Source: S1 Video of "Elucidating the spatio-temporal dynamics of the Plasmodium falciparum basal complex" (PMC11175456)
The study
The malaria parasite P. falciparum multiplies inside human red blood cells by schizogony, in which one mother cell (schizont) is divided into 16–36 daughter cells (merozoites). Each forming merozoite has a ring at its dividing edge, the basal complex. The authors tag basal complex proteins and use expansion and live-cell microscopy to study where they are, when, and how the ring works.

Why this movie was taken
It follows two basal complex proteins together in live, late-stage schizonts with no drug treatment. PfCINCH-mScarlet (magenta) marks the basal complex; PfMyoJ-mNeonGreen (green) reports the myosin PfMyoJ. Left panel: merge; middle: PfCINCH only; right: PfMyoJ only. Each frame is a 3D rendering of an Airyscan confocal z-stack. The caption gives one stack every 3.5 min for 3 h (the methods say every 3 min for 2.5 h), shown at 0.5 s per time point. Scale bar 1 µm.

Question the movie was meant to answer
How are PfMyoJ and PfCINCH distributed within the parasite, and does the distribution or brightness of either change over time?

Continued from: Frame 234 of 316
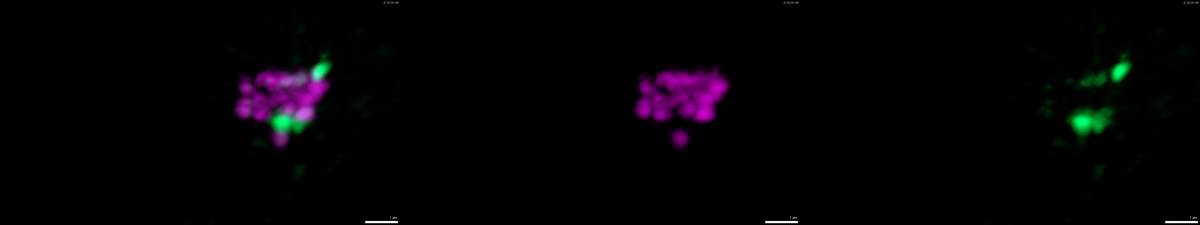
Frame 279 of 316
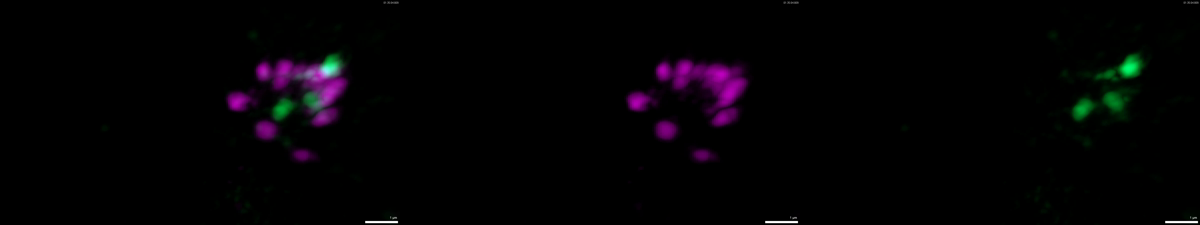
The basal complexes now move apart over three new stacks, about 9 minutes, the clearest sign so far of daughters separating. PfCINCH first sends out one focus from the far limb; then the middle of the cluster empties, leaving rounded foci around an open center and spreading from about 2.8 to 3.6 µm. Each focus is probably the narrowed ring of one merozoite, or a few, that has come free of its neighbours. Reorientation alone fits poorly, because gaps open in several directions. The PfCINCH signal falls by about a fifth as the middle empties, its first clear drop, perhaps because some rings leave the imaged depth or begin to lose PfCINCH. The foci stay close together, so egress is not shown.

PfMyoJ does not follow most of these foci. Two central PfMyoJ bodies partly overlap PfCINCH at first, then remain, dimmer, as PfCINCH moves outward. One lies where the body between the compact focus and the isolated complex was; the other continues the PfMyoJ patch left at the compact focus, so it may be former ring material. PfMyoJ may be left behind at the residual body as rings detach, although autofluorescent material there remains possible. The corner body still overlaps PfCINCH, so release, if real, is uneven.

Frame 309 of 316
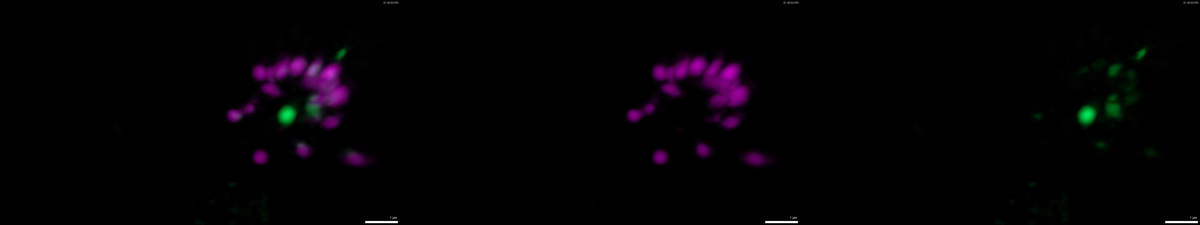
The daughters continue to separate over what are probably two new stacks, about 6 to 7 minutes, and each PfCINCH focus increasingly looks like the narrowed ring of one merozoite. The focus out on the far limb stretches and resolves into two, the upper row sharpens into separate spots, and another focus appears at the open side, widening the group from about 3.7 to 4.4 µm. Roughly 15 foci can now be told apart, near the low end of a normal brood, though some still overlap. They remain grouped, so egress is not shown.

PfMyoJ is at most faint on most foci, while one central body holds its place, becoming rounder and brighter. This fits PfMyoJ gathering at a residual body, but autofluorescent material there is not excluded. Its partner persists more dimly beside PfCINCH. The corner body abruptly vanishes, leaving a sliver outside the rings while PfCINCH beneath it stays bright. It was therefore probably not stable ring protein, which weakens frame 279's use of it as evidence for uneven release.

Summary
The basal complex is a ring at each merozoite's trailing edge. In other work it widens to almost 1 µm as the daughter grows, then narrows to close its base (PMC10317984). Here both proteins share a cluster of unresolved rings under 3 µm across, already loaded and probably already narrowed at frame 1. The movie holds 23 stacks. The small clock in the frames fits steps just under 3 min, so it covers about 63 min of a longer recording, and most frames between steps are only a changing view.

PfMyoJ declines on the rings almost from the start while PfCINCH holds. Summed over the cluster, PfMyoJ is down by about 30% at 20 min (frame 84), by half at 29 min (frame 129) and by over 80% at 46 min (frame 219), when PfCINCH is down only about 7%. From about 52–55 min (frames 249–264), the PfCINCH foci spread around an open center and their summed signal falls, by about 30% from the start at the end. By frame 309 (63 min) roughly 15 discrete foci are scattered, probably narrowed rings of separating merozoites. No ring is followed as it closes, and egress is not shown. PfMyoJ's part in contraction is untested.

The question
The movie answers this largely. PfMyoJ and PfCINCH coincide at the basal complexes at first (frames 1–39), then PfMyoJ fades steadily and unevenly, fastest on the limb far from the compact focus, and is at most faint on most foci by frame 309. PfCINCH stays nearly constant until the rings spread, then resolves into separate foci. Selective PfMyoJ loss is the likeliest reading. Faster bleaching of PfMyoJ-mNeonGreen could contribute: in the companion PfSLACR-mNeonGreen recording the same tag also dims, but over ten steps it falls only about 14% relative to PfCINCH, against about half for PfMyoJ here. Patchiness also argues against bleaching alone. Early unequal proportions within rings are unresolved, because a channel offset could produce them. This is one schizont, measured on rendered, partly saturated images.

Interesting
First, PfMyoJ fades well before the rings visibly spread (frames 54–234 versus 249–309), and some sites fade earlier. PfMyoJ might leave as narrowing finishes, with sibling rings out of step; another ring protein, PfPPP8, is known to leave during contraction (PMC10317984). I am fairly confident in the order, less in the asynchrony. Tracking single-ring diameter and both intensities, with tags swapped to control for bleaching, would test it.

Second, a bright central body without matching PfCINCH remains as the foci move outward (frames 279–309). It could be PfMyoJ gathered at the residual body. In the companion PfSLACR recording a central mNeonGreen-channel patch also stays while PfCINCH foci scatter, just before the foci all but disappear. So this may be a shared fate of ring proteins or shared autofluorescence. My confidence is low to moderate. A residual-body marker or hemozoin imaging, plus an untagged parasite, would test it.

Third, bright PfMyoJ-channel bodies lacking PfCINCH appear, jump by 1–2 µm between stacks and vanish from frame 54. PfMyoJ is already declining on the rings by then, so timing alone does not exclude shed protein, but the jumps fit a mobile pool or particles, perhaps outside the parasite. Confidence in the motion is fair; in identity, low. Faster imaging with a membrane marker and untagged controls would help.

